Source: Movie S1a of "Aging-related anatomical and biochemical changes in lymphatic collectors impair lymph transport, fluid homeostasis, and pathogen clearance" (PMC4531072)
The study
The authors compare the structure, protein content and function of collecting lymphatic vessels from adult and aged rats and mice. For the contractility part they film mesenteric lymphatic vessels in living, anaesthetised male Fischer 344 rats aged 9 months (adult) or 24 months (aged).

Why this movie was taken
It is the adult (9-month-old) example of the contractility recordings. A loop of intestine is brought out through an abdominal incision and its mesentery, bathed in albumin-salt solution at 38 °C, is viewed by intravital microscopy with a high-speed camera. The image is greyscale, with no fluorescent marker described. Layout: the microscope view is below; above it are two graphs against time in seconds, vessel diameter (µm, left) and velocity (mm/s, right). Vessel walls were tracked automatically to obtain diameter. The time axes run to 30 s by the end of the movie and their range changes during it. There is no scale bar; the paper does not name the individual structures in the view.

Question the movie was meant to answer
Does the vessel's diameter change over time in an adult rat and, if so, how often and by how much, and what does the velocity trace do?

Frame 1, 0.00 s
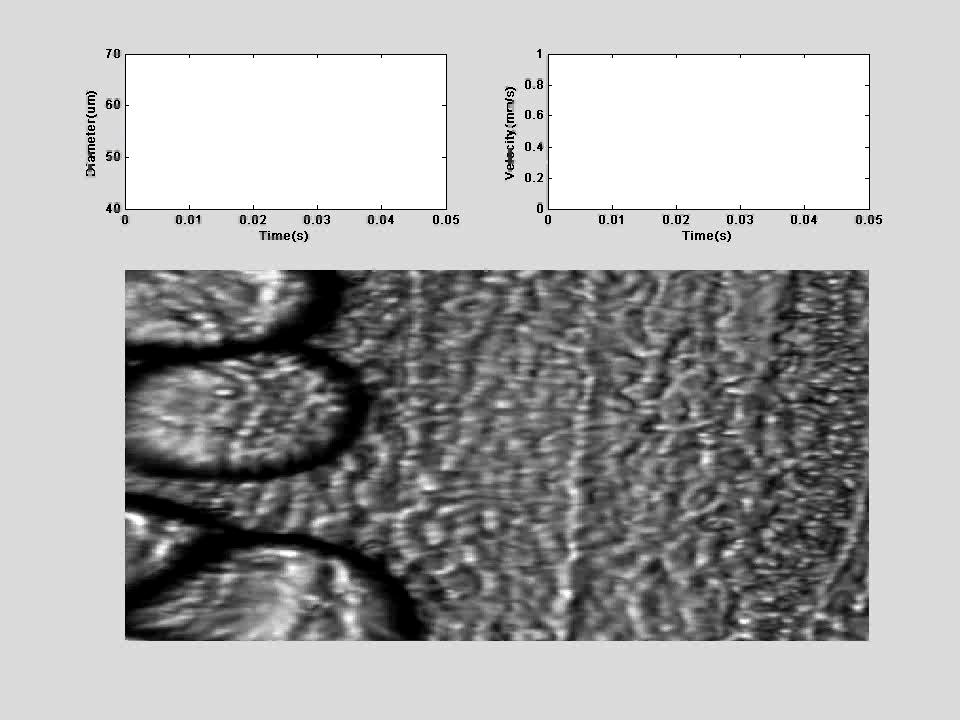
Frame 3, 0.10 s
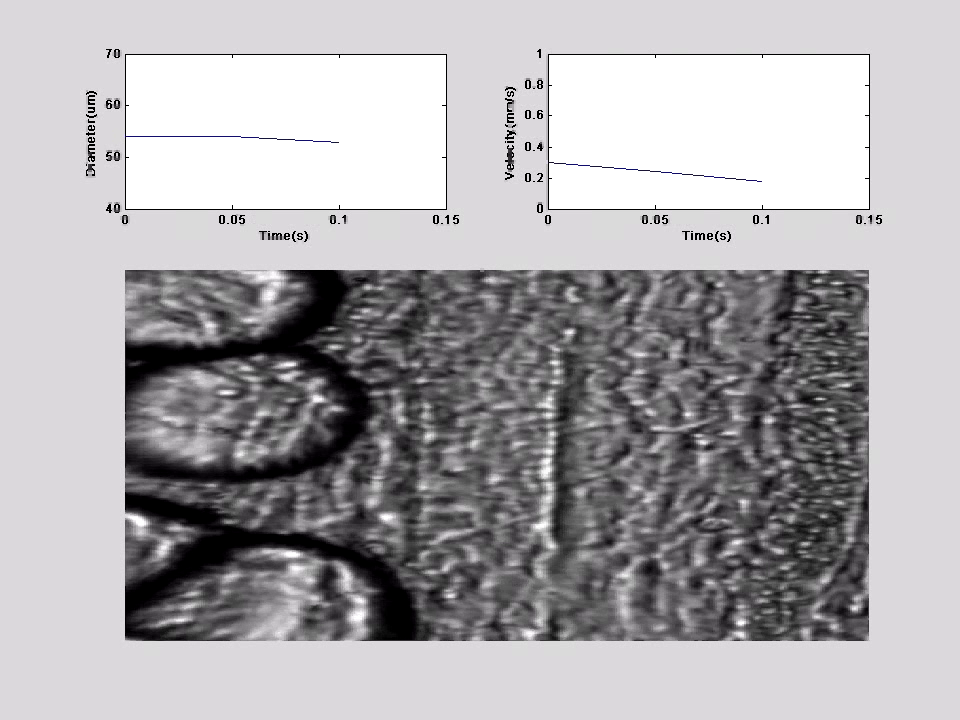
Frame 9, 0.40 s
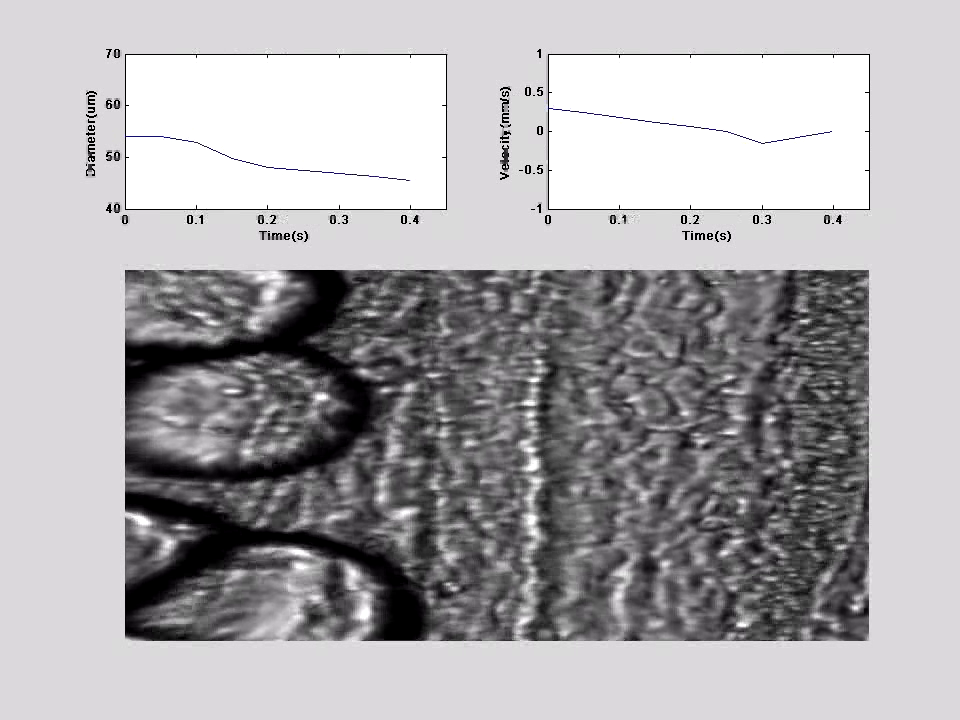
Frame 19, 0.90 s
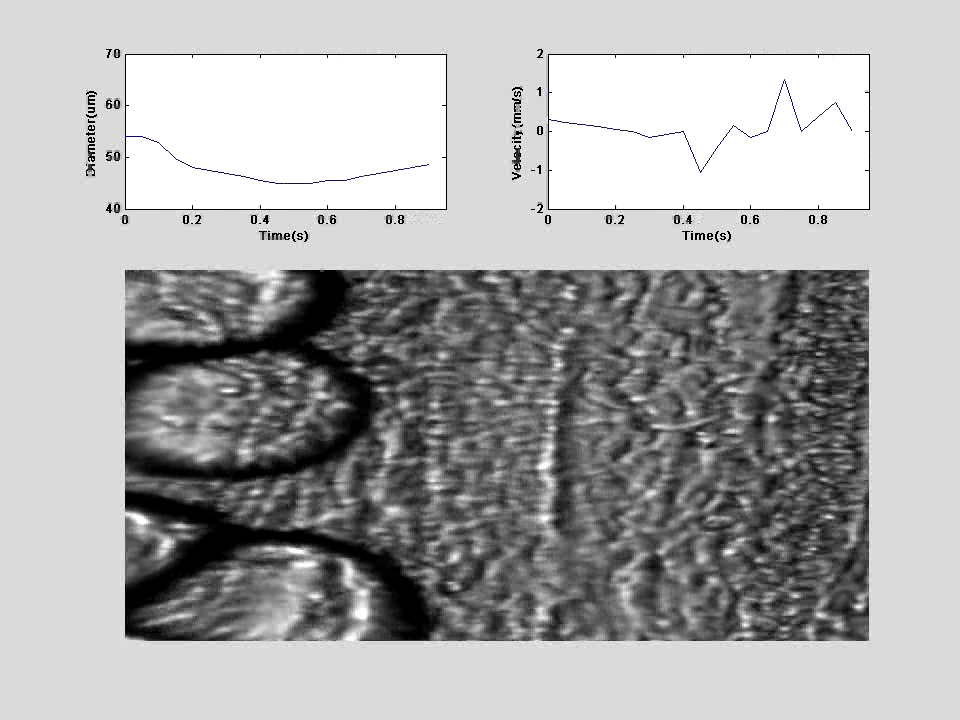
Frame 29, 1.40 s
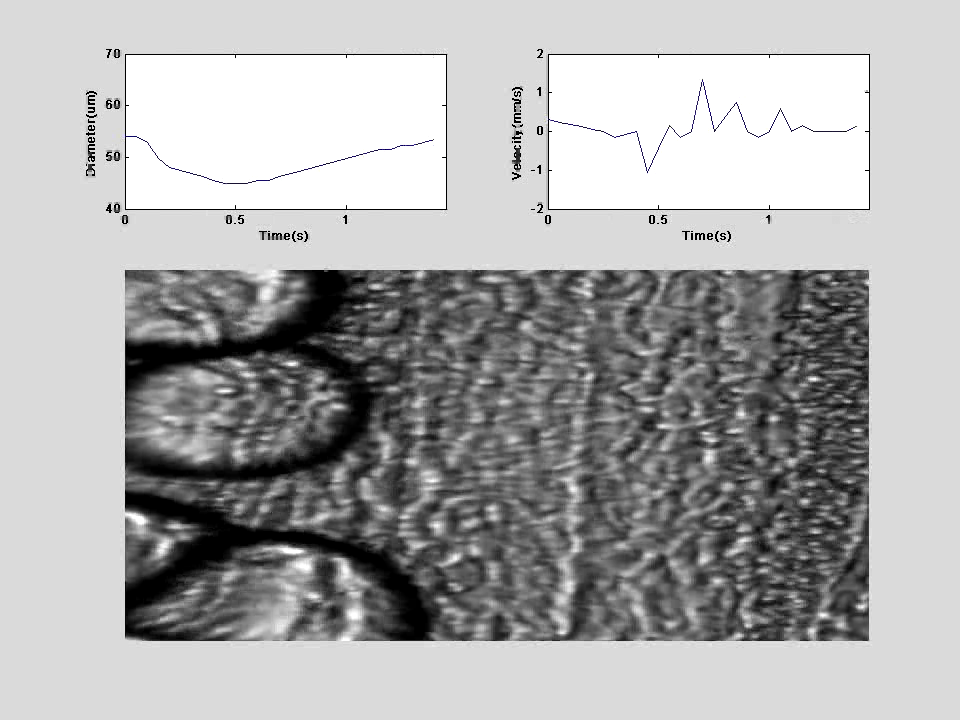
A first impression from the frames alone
Contraction onset seems to come in two mechanical forms that alternate from beat to beat. Seen: frames 1 and 3 (first beat) closely resemble frames 307 and 309 (third beat). In both, the far wall is slanted, then smooth and bright, with the stretch beside the lower adipocyte blurred. At comparable closure in the second beat (6.20 s) and fourth beat (25.20 s) the far wall is straighter and already beaded. The notes record an axial tissue tug that alternates in the same order (beats 1 and 3 against 2 and 4). Known: lymphatic contraction waves can travel either way. Inference: two pacemaker sites, one at each end, may take turns to lead, or neighbouring segments may pull alternately. Strict alternation, if real, would suggest coupled or competing pacemakers rather than random origin. With only four beats, chance is easily possible.

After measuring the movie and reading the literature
Lymph vessel's squeeze reverses direction between beats
In one lymph vessel of one living adult rat, the end of the view that squeezed first switched at each of three beat-to-beat intervals (four beats, the first already under way when filming began), and nearby tissue was tugged toward that end; where the squeezes start was not seen, and four beats cannot show a rule.

Four beats of one vessel cannot test whether alternation is a rule, and the starting sites are outside the view. What can be tested is whether the beats differ as the first reader thought. They do.

Collecting lymphatics pump by waves of muscle contraction that can start at either end of a segment. I traced the far wall row by row as fraction closed. As beats 1 and 3 begin the bottom of the view is ahead (gradient +0.12 and +0.15 at about one-fifth closure); as beats 2 and 4 begin the top is ahead (-0.32 and -0.24 at about 0.4). The signs stay opposite at overlapping closures, so this is not one sequence caught at different moments. Later in beats 1 and 3 the gradient is weak or absent. Beat 1 is already under way in the first frame, so only three onsets are complete.

A separate measure agrees. Tissue beside the vessel is tugged downward at the onset of beats 1 and 3 and briefly upward in beats 2 and 4: +2.2, -1.3, +2.7, -0.9 pixels at one flank site against quiet noise of 0.2, with known synthetic shifts recovered. Tissue moves toward the end that closes first. Farther out, beat 4 is within noise. A cruder timing method is mixed: vessel strips mostly agree, lateral tissue shows no sign reversal and left fat contradicts. Breathing would not be locked to all four onsets.

So the leading end switches in three of three intervals. The likely cause, inferred and not seen, is waves crossing in opposite directions from at least two sites. With an unverified scale the lags fit published speeds. Strict turn-taking by coupled pacemakers is untested: even-odds random starts give such a run one time in eight. The aged rat movie offers one interval, with no reversal.

The source paper measures diameter and velocity over time and does not treat direction in the passages, Fig 2 or supplement searched. Reversal between consecutive beats is known: mouse popliteal vessels show it, with a defined switching probability, although in vivo 92.6% of beats start downstream. Isolated rat mesenteric vessels carry waves both ways. What remains is successive switching in one living rat's mesenteric vessel, with the tissue tug as its marker; two likely precedents, Akl 2011 and Zawieja 1993, could not be opened. It is a new case of a known kind. A one- to two-minute recording, as in the Methods, would test the rule.

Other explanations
1. Segments outside the view contract in varying order and tow this one, without a wave conducted through it. For: only a short stretch is seen. Against: the wall itself closes progressively. Untested; about 0.10. The leading end would still switch.

2. Breathing or gut motion. For: the axial shift is seen across the field. Against: quiet-period SD is 0.2 px (0.03 at the best site), the shift is locked to 4 of 4 onsets, and a shared shift would not by itself give a matching closure gradient. About 0.05.

3. One fixed order sampled at different phases (the reader's refuter). Against: opposite gradients at overlapping closures, +0.15 at 0.18 and +0.10±0.07 at 0.65 (beat 3) versus -0.045 at 0.10, -0.24 at 0.38 and -0.12 at 0.75 (beats 2, 4). About 0.03.

4. Splice or tracking error. Against: no splice at onsets; synthetic shifts recovered. About 0.02.

Separate question, rule or chance: random choice between two sites is not excluded and is preferred to a coupled rule. Even odds give 1 in 8. With the 92.6% bias reported for mouse popliteal vessels in vivo the run would be about 1 in 100 (2 x 0.926^2 x 0.074^2 = 0.009), so so strong a bias probably does not hold here; but that is another species and vessel.

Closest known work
Nearest opened: PMC7600536, Castorena-Gonzalez 2020. Same: consecutive contractions of one vessel start at opposite ends (first two downstream, third upstream), a switching probability is defined, waves run at 7-8 mm/s. Differs: mouse popliteal; controls have at most two sites, one usually dominant; in vivo 92.6% start downstream; constant alternation of sites is described for Cx45-deficient vessels.

PMC12148206 (opened), 2025. Same: rat mesenteric lymphatics with antegrade and retrograde waves, direction scored per contraction. Differs: isolated cannulated vessels, direction averaged over 2 min; no beat-by-beat alternation in the passages read.

PMC12425481 (opened): isolated vessels typically show a single pacemaker site unless damaged or uncoupled.
PMC10692214 (opened): model with antegrade, retrograde and mixed pacemaker directions.

What is left as new: three successive switches of the leading end in a rat mesenteric vessel in the living animal, and the sign of the neighbouring tissue tug as a marker of it.

Not checked: Akl 2011 (J Biomed Opt, sharing authors with the source) and Zawieja 1993 (Am J Physiol) are the likeliest precedents; neither turned up in the open collection, so even this remainder may be known.

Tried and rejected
Tracking from the last frame had jumps in low-contrast patches, so patches were re-anchored to pre-beat frames. Patches at flank 500 and 570 lost lock or hit the search limit near peak closure and were not used. Profile-correlation timing was mixed: vessel strips mostly agree, lateral tissue shows no sign reversal and left adipose contradicts. The first null for flank 630 was invalid (SD 0, offset 14) and was redone in a check. The request for the main movie's file to get the missing frames was refused. Beat spacing of roughly 6, 9 and 10 s shows no long-short alternation. The velocity trace gave no clear sign change by beat type. In S1b, the two walls gave opposite slopes.

